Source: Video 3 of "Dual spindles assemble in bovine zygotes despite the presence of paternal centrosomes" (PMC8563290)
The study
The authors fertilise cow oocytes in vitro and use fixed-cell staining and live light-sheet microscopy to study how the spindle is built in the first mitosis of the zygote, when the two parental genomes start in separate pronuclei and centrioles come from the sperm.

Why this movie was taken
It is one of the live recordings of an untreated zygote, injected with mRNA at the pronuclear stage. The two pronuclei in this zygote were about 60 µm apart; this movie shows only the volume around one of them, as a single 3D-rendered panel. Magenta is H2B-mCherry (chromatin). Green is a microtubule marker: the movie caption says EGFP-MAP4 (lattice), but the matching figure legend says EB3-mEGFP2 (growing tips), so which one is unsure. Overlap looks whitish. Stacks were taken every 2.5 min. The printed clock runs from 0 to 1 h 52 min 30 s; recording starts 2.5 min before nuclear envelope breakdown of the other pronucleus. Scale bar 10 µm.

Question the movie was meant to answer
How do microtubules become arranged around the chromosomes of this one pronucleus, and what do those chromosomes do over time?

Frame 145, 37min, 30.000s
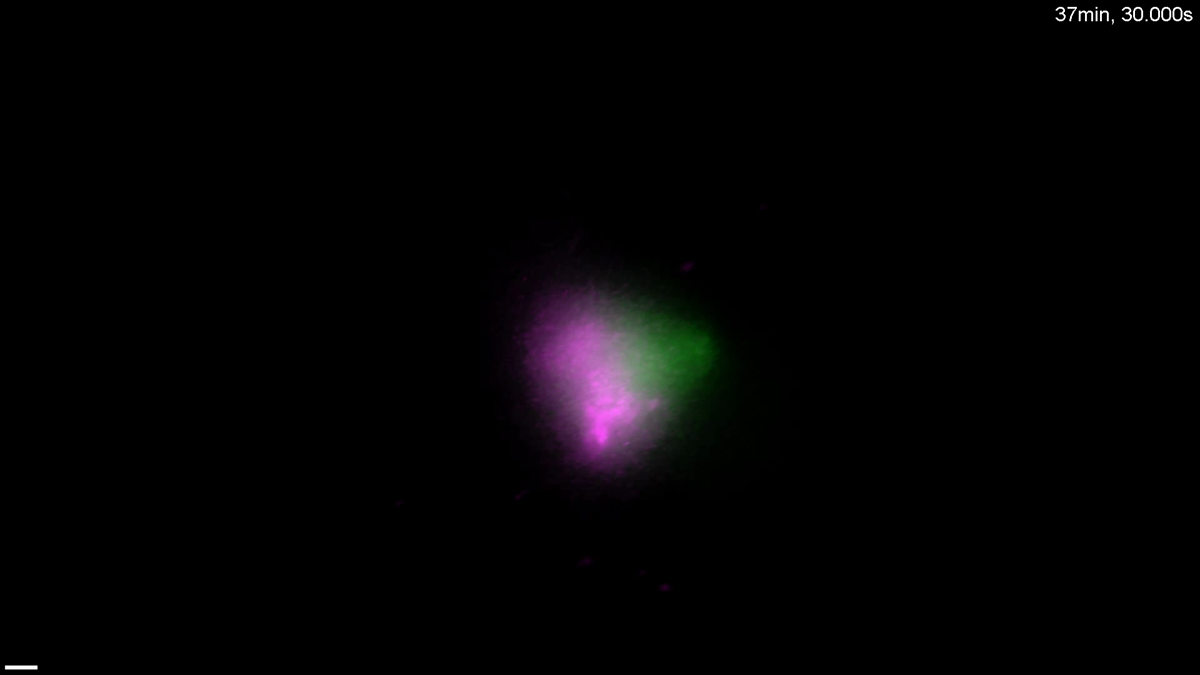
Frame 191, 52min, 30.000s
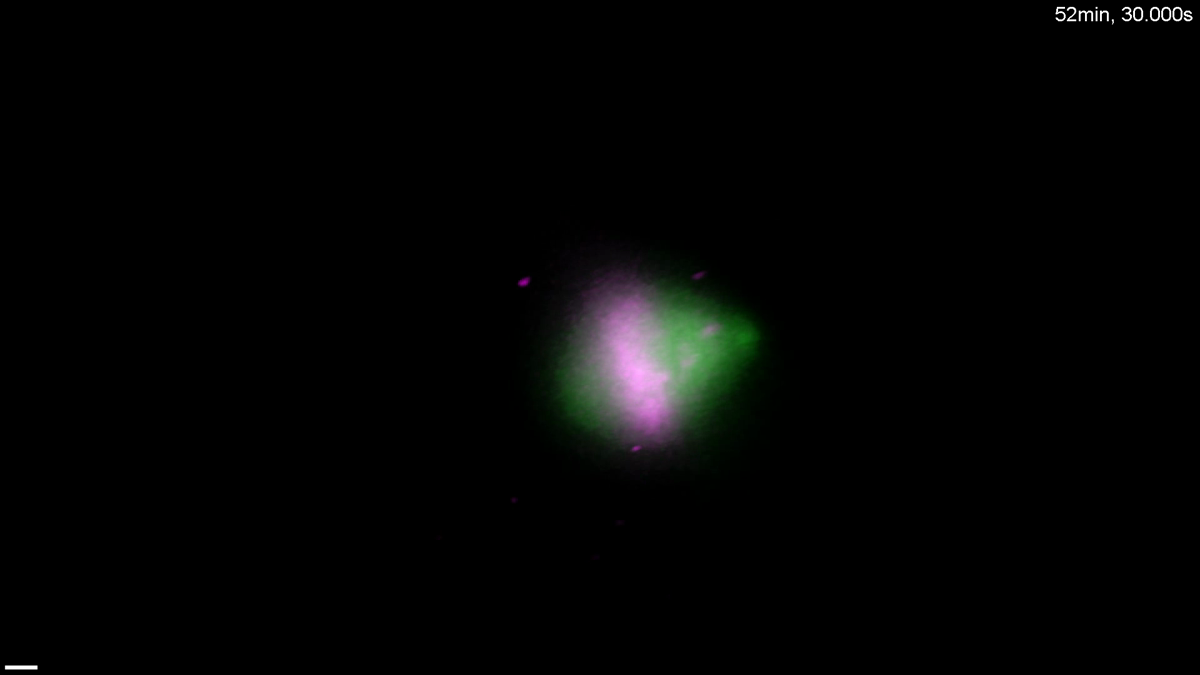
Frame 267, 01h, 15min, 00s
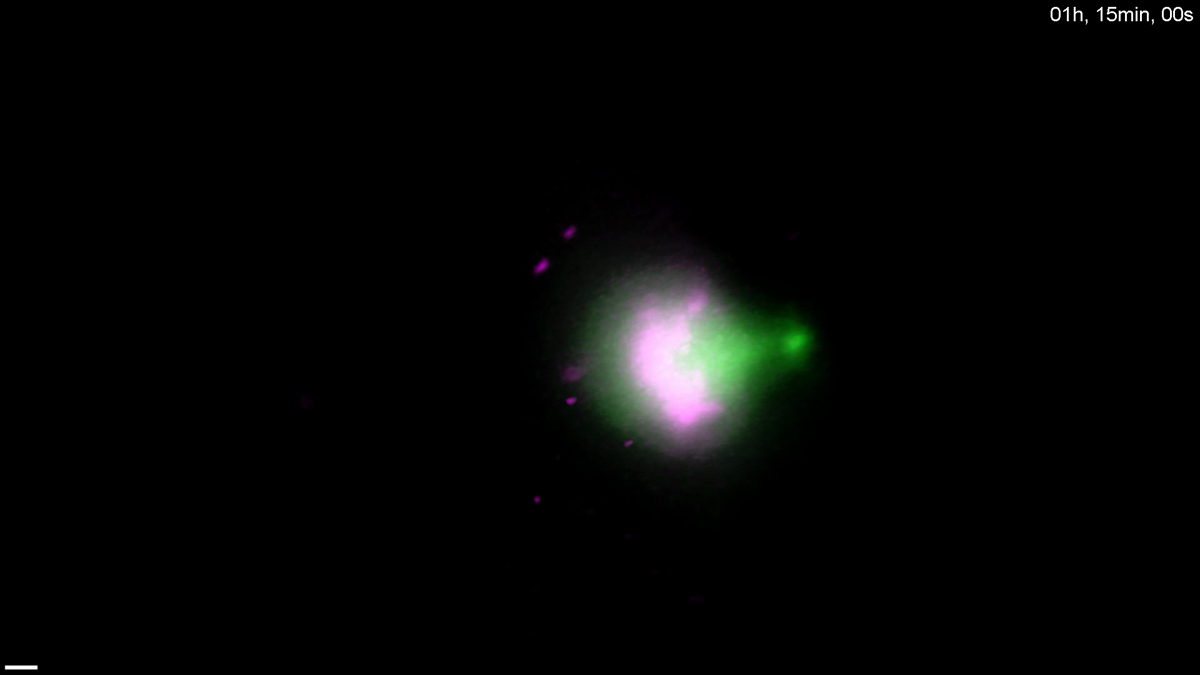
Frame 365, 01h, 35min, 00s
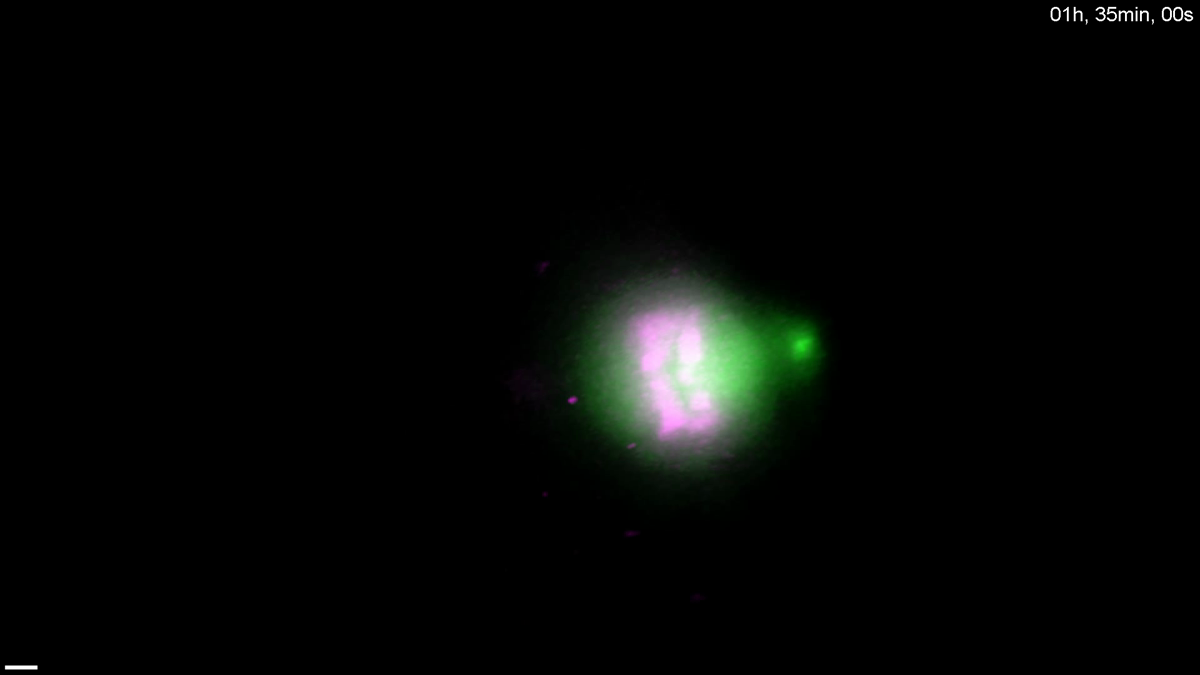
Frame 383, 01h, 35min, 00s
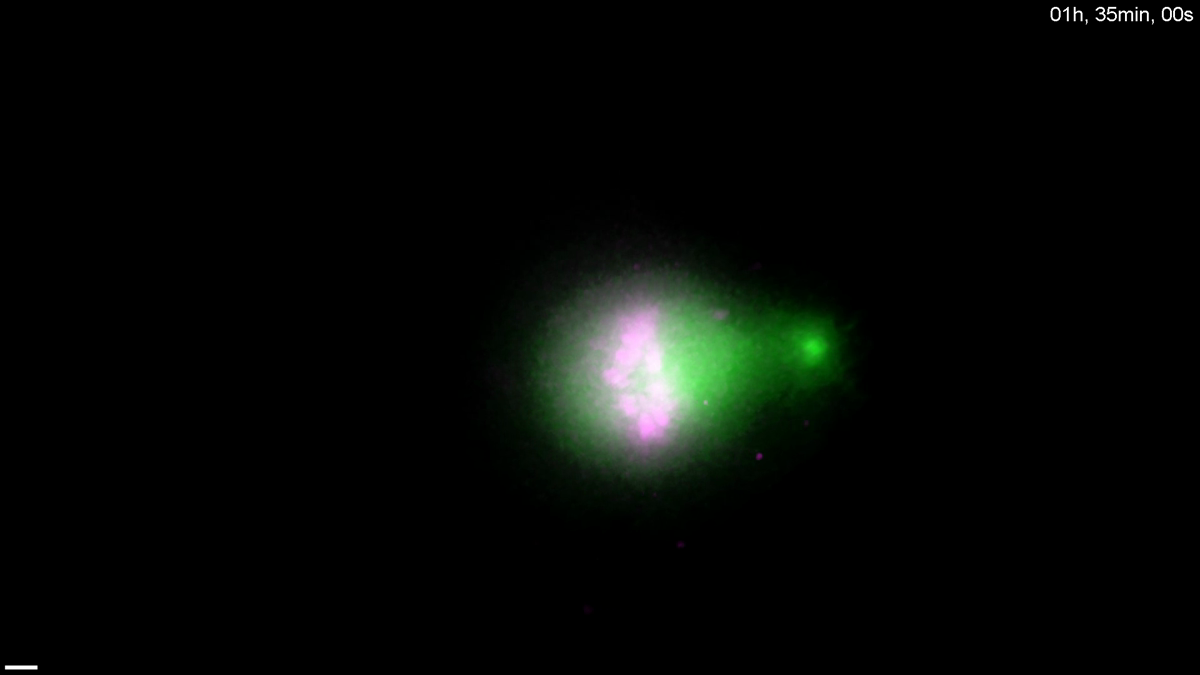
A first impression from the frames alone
One genome builds a working bipolar spindle with one sharp aster-like pole and one half with no visible focus. Seen: one half tapers through a neck to a bright focus about 50 µm from the plate. The other half is a dome that fades out, and no second focus emerges in any view of the rotation, yet H2B later splits into two sets. Inference: one centrosome may go to each genome, with chromatin-driven nucleation and motors building the other half. The asymmetric geometry of one such spindle, and its ability to segregate chromatids, deserve separate study even if dual spindles are already known in cattle zygotes.

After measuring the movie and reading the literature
Cow zygote spindle with centrosome at one pole
In one cow zygote whose two parental genomes stayed far apart, each genome (2 of 2) built its own two-sided spindle with a centrosome-like microtubule focus seen at one end only and still split its chromosomes, as the source paper already reports for this same zygote.

What cannot be tested comes first. No movie has a centriole marker, so absence of a centrosome from the dome cannot be shown here. My automatic search found the known second focus of a two-centrosome spindle in only 1 of 3 frames. The claim therefore rests on direct viewing, the line profiles and the paper's own staining.

When the two pronuclei of a cow zygote stay apart, each genome can build its own spindle. In this zygote 2 of 2 spindles show one focus and one blunt half. In the main movie a green focus sits beside the pronucleus before its array forms. At metaphase the profile has a distal peak on that side and none on the other, in 6 of 6 frames covering 2 time points. Opposite-side contrast was 8-12, against 86-93 for the focus at 1 h 35 min, and added spots of 20-40 grey levels were recovered. A bright second focus is excluded; a dim one is not. In Video 1 both foci are visible. The sister spindle in Video 4 has no distal peak opposite its focus in 3 of 3 frames, although the cone search was uninformative there.

Some measurements go against the first reader or remain unexplained. The '50 µm' distance follows a bar that is probably short by about two: the pronucleus measures 35 µm by it and 17 µm in Video 5, where the focus lies 19-22 µm away in projection. The mass ratio varies with view, 1.37 to 1.88. In frames 603 and 611 the focus weakens and a weak extra spot appears on the same side.

The paper describes this zygote as two monocentrosomal spindles that bipolarised and segregated, 1 of 21 filmed, then failed cytokinesis. Fig 3C marks its centrosomes. Staining scores 77% of distant spindles as monocentrosomal. Halves differ by 1.21 in mass, 1.14 in width and 1.24 in length, none significantly beyond natural asymmetry. The proposed separate study therefore exists already.

Untested: that chromatin and motors build the dome, and that segregation is accurate. Another group reports private parental spindles in cattle, without, in the passages read, one centrosome per spindle. A side lead, more fragmented daughters opposite the focus, comes from one embryo and has contrary signs.

Verdict: the observation holds for one zygote, the mechanism is inference, and nothing in it is new beyond the source paper.

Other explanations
1) A second centrosome hidden by depth or blur in the dome. For: this spindle is deep and blurred, and a dim focus is below my limit; even the control's second focus was missed automatically in 2 of 3 frames. Against: no distal peak in 6 of 6 frames; the sharper sister spindle shows none; it would need a third centrosome in the zygote. About 6%.
2) The focus is a focused pole or cytoplasmic aster, not a centrosome. For: no centriole marker. Against: it precedes the array; matching fixed foci carry Nedd1/Cep192. About 3%.
3) Both centrosomes at this one focus. For: the weak second spot on the same side in frames 603 and 611. Against: the sister spindle has its own focus from frame 1. About 1%.
4) Projection or rendering exaggerates the asymmetry. Partly true: mass ratio ranges 1.37-1.88 by view. It does not remove the single focus.

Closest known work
PMC8563290 (source; opened by passages): same spindle, same claim, same comparison of halves, with staining. Nothing is left as new in the stage-one finding. 
PMC9528162 (opened by passages): the nearest other paper; bovine zygotes with private parental spindles and mono-parental or multinucleated daughters. Same genome separation; the passages read do not score one centrosome per spindle. 
PMC11199590 and PMC11316026: listings only, not opened; leads on human zygote spindle shape and on segregation after failed centriole duplication.

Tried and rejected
The printed scale bar at face value (2-fold disagreement with Video 5). Top-six DoG spots over the whole spindle: does not list the control's second focus. Opposite-cone search as sole proof of absence: control passed in 1 of 3 frames and it is uninformative in Video 4. Video 2 as a control: too blurred. Fragment counts as a result: segmentation unstable. Literature searches gave nothing closer than the source.

